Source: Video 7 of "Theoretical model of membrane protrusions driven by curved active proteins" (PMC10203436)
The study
The authors simulate closed membrane vesicles carrying curved protein complexes that push on the membrane, as actin polymerization does, and compare the simulated shapes with live cells.

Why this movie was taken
It is part of the live-cell data set for that comparison. It shows cultured human U251 glioblastoma cells in which the gene for IRSp53, a curved membrane-binding protein, was knocked out and GFP-IRSp53 put back. Green is GFP-IRSp53; red is mCherry-lifeact, which labels actin filaments; overlap looks yellow or orange. Imaging was by lattice light-sheet microscopy. Two panels are separated by a black bar and appear to be two perpendicular views of one small region: probably a section parallel to the plasma membrane (left, wider) and a section across it (right, narrower). The paper shows periphery, middle and center regions of the cell; which one this is, is not stated in the available caption. There are 200 frames; frame interval and scale are not given, and no clock or scale bar is visible.

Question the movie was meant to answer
Where are IRSp53 and actin in protrusions at the cell surface, and what, if anything, do these protrusions do over time?

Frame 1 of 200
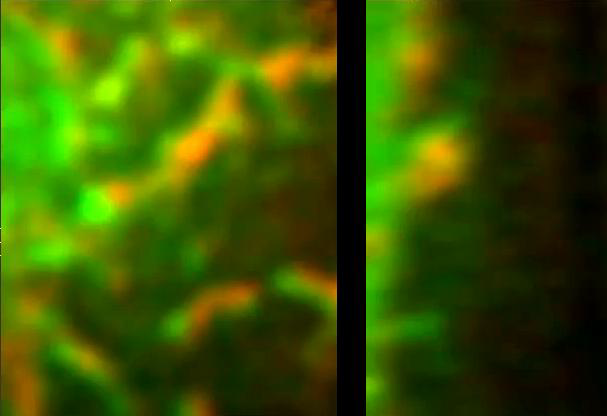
The surface of this glioblastoma cell carries actin-supported folds and slender fingers, in which IRSp53 lies beside or at the ends of the filaments rather than matching them exactly. IRSp53 is known to bind the inner face of the plasma membrane through its curved I-BAR domain, favouring membrane that bends outward as in a filopodium. Its SH3 domain recruits actin regulators such as VASP, Eps8 and WAVE, under Cdc42 or Rac control. Curvature can thus gather the protein, and the actin it promotes can push out more curved membrane; the simulations model this feedback, and the movie tests where the partners sit and what the protrusions do.

The two sections appear to cross along one line, so some structures can be read in both directions. The long actin structure in the section along the surface, with a compact IRSp53 cluster at its end, meets the thick two-label projection in the perpendicular view, so it is probably a fold or ridge cut across rather than a finger. The thin IRSp53 finger rises near the IRSp53 patch at one end of a shorter, curved actin structure. That actin lies along the surface beside the finger, which could explain why the finger itself shows little lifeact. The broad IRSp53-rich band is probably the cell body and its surface. One frame cannot show which protrusions are growing, retracting or bending, nor whether IRSp53 arrives before actin.

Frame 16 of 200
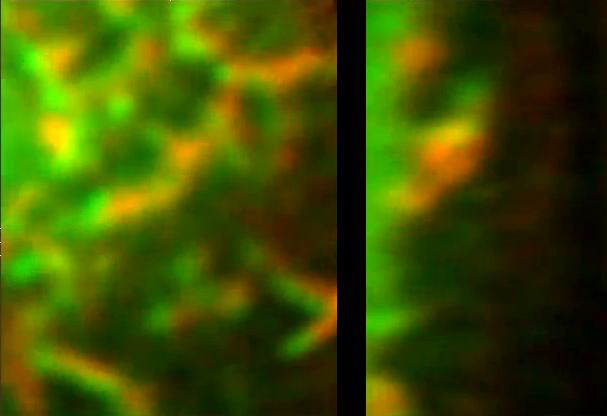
The cell is remodelling these protrusions individually: some gain actin while neighbours lose it, as expected if local assembly and disassembly compete within one shared cortex. In the view across the membrane, the thick projection reaches farther out and becomes a slanted, lifeact-rich structure, with IRSp53 extending beyond its actin on the outer side. The thin IRSp53 finger tilts and then shortens, through retraction or by swinging out of the section.

In the other section, actin fills the gap leading to the IRSp53 cluster, which stays at the end of the long structure. A new limb appears beside an existing actin structure, first as a small IRSp53 spot and then as an actin-containing arm with IRSp53 at its free end, forming a V. This fits IRSp53 marking curved membrane where actin is extended, but movement into the section could look the same. The curved actin structure beside the thin finger fades and breaks up while its IRSp53 patch persists, so IRSp53 alone does not keep actin there.

In the last few frames a compact spot, much brighter in lifeact than its surroundings, appears within the IRSp53-rich zone and shifts position from frame to frame. That is more like a mobile body under the surface than a growing protrusion.

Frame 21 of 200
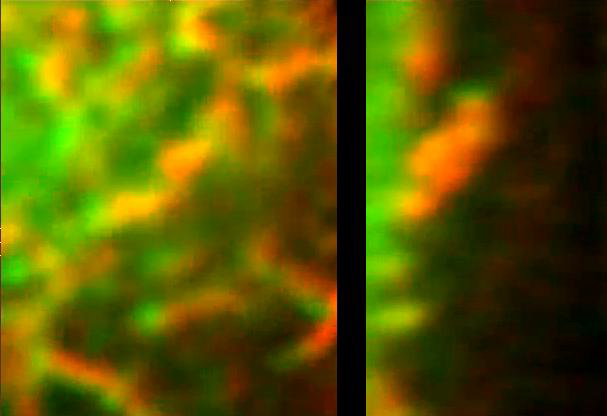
The cell keeps building at its surface while the thick slanted projection hardly advances. In the view across the membrane, the outer part of that projection stays rich in IRSp53, and lifeact gains only slightly along it before the last frame, with an IRSp53 cap remaining at the tip. IRSp53 is therefore detected at the outer end where lifeact is still weak. That fits recruitment of actin regulators by membrane-bound IRSp53, though a fold swinging into the section could look similar. In the final frame lifeact jumps by about half across the whole field, including dark background, and GFP-IRSp53 by about a tenth. This is probably intensity scaling rather than a burst of polymerization, so the apparent filling of the tip and the masking of IRSp53 in this frame should not be read as biology.

Nearer the thin finger, which lengthens slightly again, a second, shorter IRSp53 finger emerges, so the cell is probably still initiating protrusions. In the other section, the IRSp53 cluster at the end of the long structure persists until the jump, whereas IRSp53 on the V's lower arm weakens over the last few frames before it while the arm's actin stays: enrichment can change on one protrusion independently of its neighbour.

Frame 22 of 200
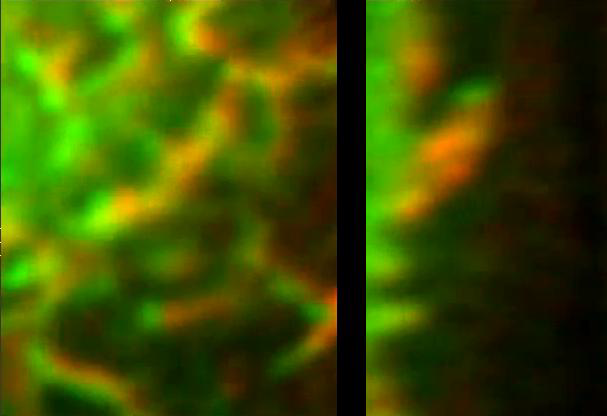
The protrusions keep their basic architecture over this single step, with actin in the core and IRSp53 at the membrane around it or at its end. Lifeact returns to its earlier level across the whole field, including in structures that do not move, so the drop is better explained by intensity scaling reversing than by sudden depolymerization, and it supports reading the previous jump the same way.

The slanted projection shows its actin mostly in the middle and base, while a distinct IRSp53 cap sits at the outer end. The two thin IRSp53 fingers persist with little detectable actin. In the other section, the IRSp53 cluster is again clear at the end of the long structure, and IRSp53 lines a second curved actin structure near the corner of the region. The first curved structure, beside the thin finger, really has regained some actin, because its line remains continuous now that the scaling is normal. IRSp53 on the V's lower arm is still lower than before the jump, so that loss was not just masking.

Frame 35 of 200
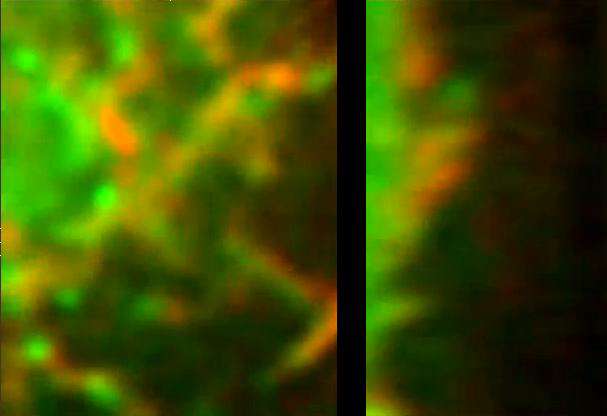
Actin is being redistributed locally, with some folds thinning while a bright lifeact focus appears at the border of the IRSp53-rich zone. The focus is present for one frame, gone the next, then returns a little to one side and stays as a compact, elongated spot that shifts between frames. Neighbouring structures do not brighten with it, so intensity scaling cannot explain it. Such sudden appearance, and the similar moving spot seen earlier, make a mobile body entering the section more likely than local filament assembly, though a turning bundle is not excluded.

Meanwhile, the long actin structure weakens near its IRSp53 cluster, which condenses to a small spot. The first curved structure loses most of its regained actin while its IRSp53 patch persists, and the IRSp53 lining of the second one, near the corner, resolves into separate spots along thinner actin. The V's arms become richer in lifeact.

Across the membrane, the slanted projection pulls back slightly and its actin separates into two strands. Its IRSp53 cap fades and sits apart from the actin, weakening my suggestion that IRSp53 there was recruiting actin. The shorter finger disappears, while the older one thins and tilts.

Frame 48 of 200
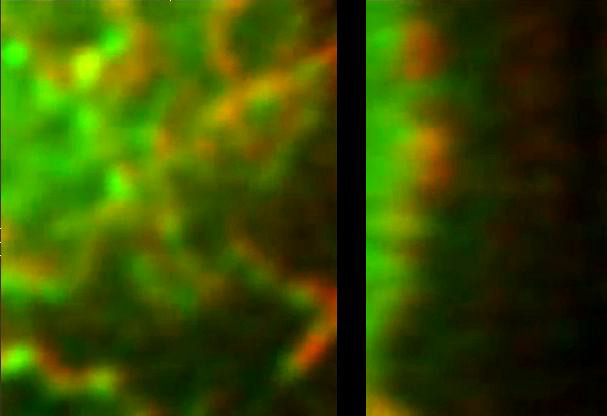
The bright focus leaves almost as quickly as it came, while the protrusions seen across the membrane draw back. The focus rounds up, shifts back and forth along the border of the IRSp53-rich zone, then vanishes within a few frames while the IRSp53 spot beside it persists. It is about twice as bright as its surroundings in lifeact but only slightly brighter in GFP-IRSp53, so its apparent double labelling comes partly from the IRSp53-rich cytoplasm around it. While it is present, a small bright spot shows at the matching level in the other view, inside the cell band rather than out in a protrusion. A compact body moving under the surface, perhaps a vesicle, now explains it better than a cortical actin patch, though actin around such a vesicle remains possible.

The slanted projection shortens into a blunt actin mass against the IRSp53 band. The thin finger lengthens briefly, then shrinks to a stub and disappears, along with the IRSp53 patch at its foot, suggesting retraction, though tilting out of the section could contribute. By contrast, the V's lower arm keeps strong actin with IRSp53 at its free end, and the curved structure near the corner keeps its actin between two IRSp53 patches, so turnover remains local.

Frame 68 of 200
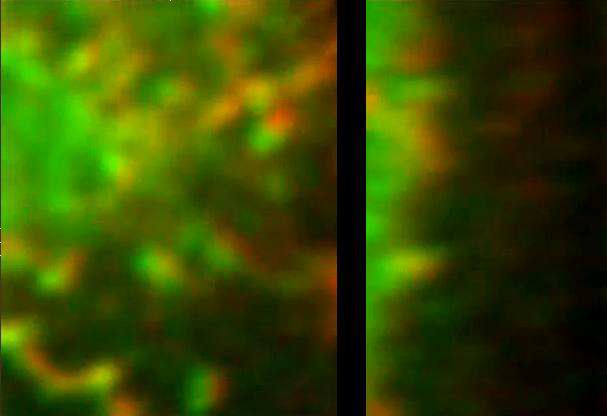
The cell starts new protrusions from its IRSp53-rich surface while older ones are lost. In the view across the membrane, IRSp53 gathers at one site as a low bulge, which then extends into a short finger with lifeact in its outer part. IRSp53 leads: its signal reaches farther out than lifeact until close to the end of this interval, as expected if curved-protein clustering helps initiate protrusion, though weaker lifeact or a finger moving into the section could look similar. A second, thinner finger emerges nearer the old projection and remains mostly IRSp53.

In the other section, diffuse IRSp53 ridges resolve into compact patches, several with actin on one side. One lies directly under the first finger, so at least some patches are protrusions cut across. The V's lower arm pivots before its signal fades, which makes movement out of the section as plausible as disassembly. The curved structure near the corner keeps its actin between IRSp53-rich ends, showing that stable and short-lived assemblies coexist.

Deeper in the cell band, a round, lifeact-bright body now flashes in and out at nearly the same place, strong in one frame and weak or almost gone in the next. Actin is unlikely to assemble and dismantle in that rhythm, so a body moving through the section is more likely.

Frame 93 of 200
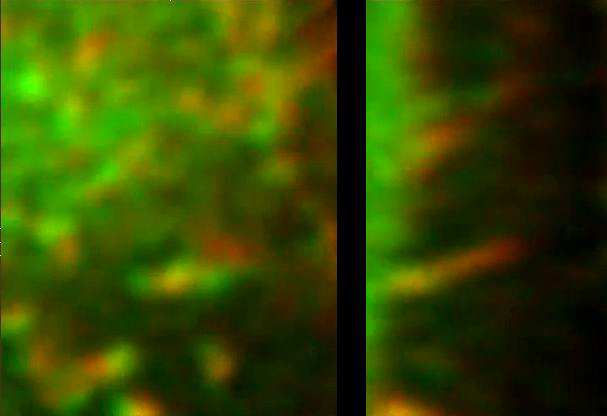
The cell is now extending one protrusion well beyond its surface, with actin filling the shaft while IRSp53 stays concentrated near the base. In the view across the membrane, the finger that began as an IRSp53 bulge lengthens, shortens slightly, then extends faster, roughly doubling its reach. Its outer shaft is rich in lifeact with little detectable IRSp53. Actin polymerization probably drives this growth, while IRSp53 may help initiate or stabilize the curved neck; tilting into the section could add apparent length. My early picture of IRSp53 as mainly a tip marker does not hold for this finger.

At its foot in the other section, neighbouring IRSp53 patches join into an elongated assembly around an actin core, so the finger seems to rise from a short ridge. Elsewhere, the thin IRSp53-rich finger disappears and the old projection sends out actin again. The curved structure near the corner finally loses its continuous actin, so even this longer-lived assembly is remodelled.

The round body inside the cell band keeps flashing in and out until shortly before the end of this interval. It stands out strongly in lifeact but only slightly in GFP-IRSp53. It could be a lysosome or late endosome, where red fluorescent proteins cut from their partners can accumulate in other systems [PMC10085801], though nothing here identifies it.

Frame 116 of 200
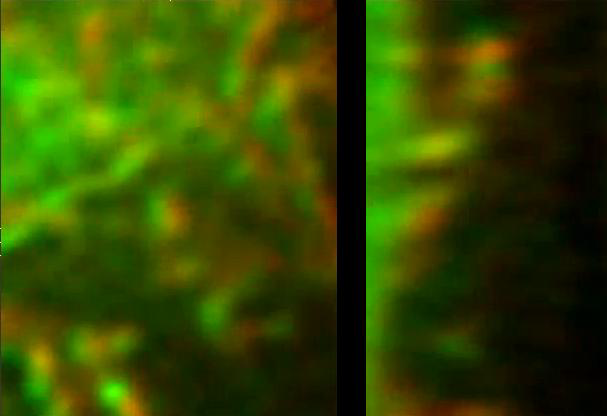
The cell loses its longest actin finger while a neighbouring fold rises with IRSp53 along its height. In the view across the membrane, the long finger steepens, its outer lifeact fragments and fades, and only a short stub remains nearer the neighbour. A paired IRSp53-actin spot appears at the stub's level in the other section as the old basal assembly disperses, so pivoting or sliding along the surface may contribute as much as retraction.

Beside it, IRSp53 and actin together extend what looks like a blunt finger. In the other section, separate IRSp53 patches are meanwhile joining into a continuous ridge, and that ridge meets the blunt finger where the two sections cross. The finger is therefore probably this ridge cut across: a membrane fold with IRSp53 along its foot and actin mostly higher up, suggesting that IRSp53 also assembles along surface folds.

Farther out, a two-label strand approaches from outside, seems briefly to meet a thin extension of the old projection, then compacts into a hook and later two actin foci flanking IRSp53. This could be a long protrusion buckling or coiling, as filopodia do in other cells [PMC8960877], or a neighbour crossing the section.

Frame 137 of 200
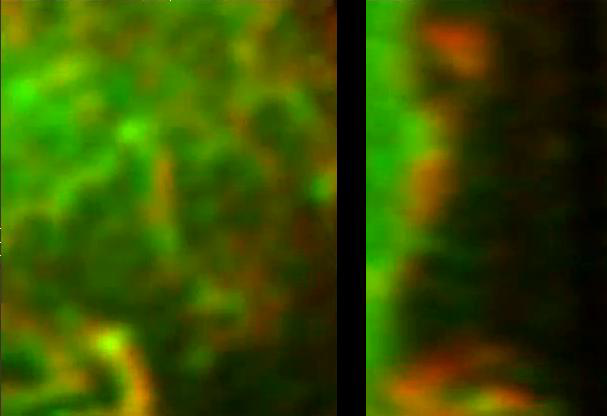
The cell is replacing slender fingers with broader, curved assemblies, as might occur when actin reorganizes from bundles into small folds or ruffles. Near the former long finger, the paired IRSp53-actin spot stretches into a rod, with IRSp53 alongside it early and also at its ends later. The perpendicular section runs almost along this rod, and there it appears as an actin strip on the outer side of the IRSp53 band. The two views together show a low actin ridge lying on the surface, so that paired spot was not simply a finger cut across its shaft. The IRSp53 ridge seen before as a blunt finger sinks toward the surface across the membrane and breaks up in the other view, so that fold is reversible.

At the edge of the region, separate two-label patches join into an arch, with IRSp53 on its inner side and crest and actin along its outer limb. Actin-rich projections extend at the same level in the other view, so a curved sheet or cup rim is plausible, though sideways entry into the section could contribute. The hook meanwhile condenses into an actin mass nearer the cell and loses visible IRSp53.

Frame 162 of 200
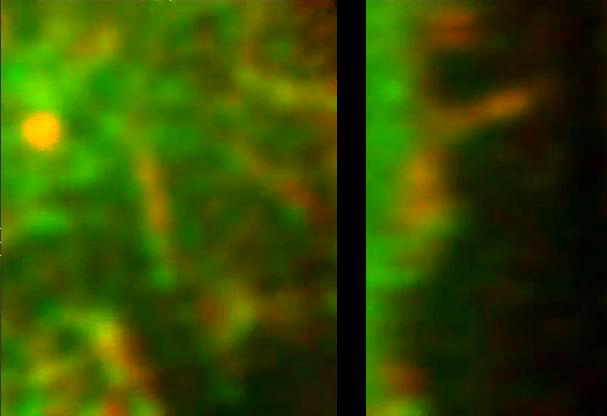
The cell turns part of its low actin ridge into a new finger while dismantling the curved assembly at the region's edge. Across the membrane, the actin strip lengthens along the surface, then separates into two mounds. The upper one sends out a slanted finger whose outer end is first relatively rich in IRSp53 and then gains lifeact as it extends. This again fits actin filling an IRSp53-marked membrane tip, although tilting into the section could contribute. The lower mound keeps IRSp53 on its outer side. In the other section the rod also lengthens, with IRSp53 at one end, and the finger's base lies on the rod where the two sections cross, supporting a persistent ridge that can seed protrusions.

The projections beside the arch compact into an actin mass away from the surface, which fades; later the arch's IRSp53-rich crest disperses, suggesting collapse or exit from the section.

A round, lifeact-bright disc like the earlier flashing body shows briefly inside the cell, returns a few frames later already formed, drifts to the edge of the view and comes back inward. A moving vesicle or particle therefore fits better than local actin assembly.

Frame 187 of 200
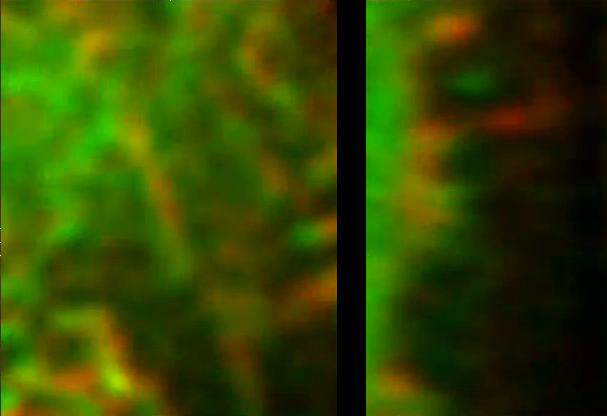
The cell drives its new finger farther out as actin takes over the shaft, but keeps the low ridge that appears to have seeded it. Across the membrane, lifeact strengthens first, while IRSp53 is still visible at the tip. The finger then lengthens and thins as its IRSp53 signal fades, so IRSp53 enrichment seems to mark early extension more than the mature shaft. Last, the tip draws back slightly and actin gaps open near the base, through local disassembly or partial exit from the section. An IRSp53 patch with little actin appears beside the finger, apart from the surface, perhaps another protrusion cut across.

The lower mound keeps IRSp53 outside its actin. In the other section, the rod lengthens and pivots with IRSp53 still at one end, while a persistent IRSp53 spot abuts actin at the opposite edge of the region.

The disc leaves, returns and leaves again, staying compact while in view; that favours a mobile vesicle or particle over local actin turnover.

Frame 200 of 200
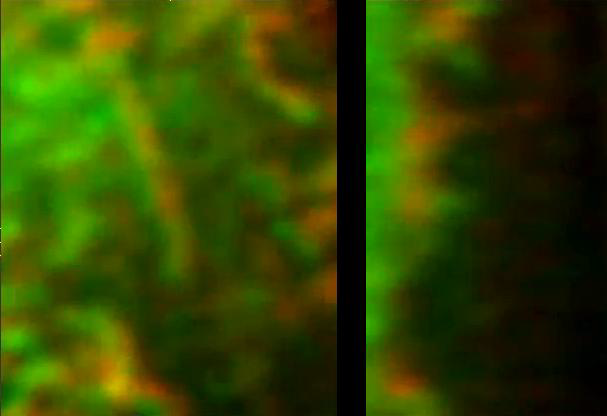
The cell first restores a continuous actin core through the long finger, then the finger all but disappears from view. Across the membrane, lifeact fills the basal gap at once, but the finger then dims and shortens slightly over several frames. It next brightens, bends and straightens to its farthest reach, close to the limit of the view. Within about two frames only a basal stub remains, with a faint trace farther out at the end. The rapid loss and lingering trace fit a flexible shaft swinging out of the section better than simple retraction, though actin loss could contribute. The quick refilling likewise makes partial exit likelier than disassembly for the earlier gaps. The lower mound retains IRSp53 on its outer side.

In the other section, the rod, which is the ridge beneath the finger, extends toward an actin focus, with IRSp53 along one flank and at its opposite end, and it stays when the finger goes. A hooked actin structure strengthens with IRSp53 at its end, while the nearby looped assembly becomes a blunter mass. Overall, IRSp53 marks bases, flanks or tips as protrusions turn over on a longer-lived ridge, but the movie cannot prove it drives them.

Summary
The cell repeatedly builds and loses small actin-supported fingers and folds on an IRSp53-rich surface. IRSp53 is known to bind outward-curved membrane and recruit actin regulators; actin polymerization probably supplies the push. Early on (frames 1-22), a slanted projection, probably a fold cut across, carried actin inside and an IRSp53 cap, while thin IRSp53 fingers beside it held little detectable actin. By frame 48 the projection had shortened and the thin fingers had disappeared. Around frame 68 an IRSp53 bulge became a finger with actin in its outer part; by 93 its actin shaft extended well beyond the IRSp53-rich base, and by 116 only a stub was visible beside a newly risen IRSp53 fold. By 137 that fold was breaking up, a low actin ridge bordered by IRSp53 occupied the surface, and an arched assembly had formed at the region's edge. The ridge apparently gave rise to another finger by 162, which lengthened, drew back slightly by 187, reached farthest at 195 and had almost vanished by 200, while the ridge remained. Some disappearances may be exits from the section.

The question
The movie answers partly. IRSp53 is concentrated along the cell surface and, in protrusions, sits beside or at the ends of actin rather than matching it: at an outer cap (frame 22), near the base (93), or along a ridge's flank and end (137, 200). Actin occupies most thicker protrusions. Protrusions emerge, lengthen, tilt, shorten and disappear (16-48, 68-116, 162-200), and some are replaced by ridge-like or arched assemblies (137). The two sections cross along one line, which shows that some apparent fingers are folds cut across (1, 116) and that the ridge and the actin strip at 137 are one object. IRSp53 sometimes precedes detectable actin (68, 162), which fits the curvature-actin feedback model. However, movement through the sections and weak lifeact signal leave order and cause unproven, the lifeact jump at frame 21 is a one-frame intensity change, and no rates can be given.

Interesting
1. A low IRSp53-bordered actin ridge persists from about frame 137 to 200, and a finger's base lies on it where the two sections cross. It could be a reusable launch site. Confidence is high for persistence, moderate for seeding, low for reuse, since only one such finger is seen. Full-volume tracking with a membrane marker, plus local Cdc42 or Rac photoinhibition, would test this.

2. IRSp53 fades from fingers' outer parts as actin-rich shafts lengthen (93, 187). It may act mainly in initiation or at the neck, or a thin shaft may simply hold too little to detect. Confidence is moderate for the pattern, low for the role. Normalizing GFP-IRSp53 to a membrane dye and comparing I-BAR and SH3 mutants would separate these.

3. Compact bodies, bright in lifeact and only slightly so in GFP-IRSp53, come and go inside the cell (13-16, 30-43, 60-90, 152-185). They shift position and can vanish and return between consecutive frames, so mobile vesicles or particles fit better than cortical actin patches. Red fluorescent proteins cut from their partners can accumulate in lysosomes in other systems [PMC10085801], one possible source. Confidence is moderate that they move, low for identity. A lysosome dye, or a different actin label, would distinguish these.

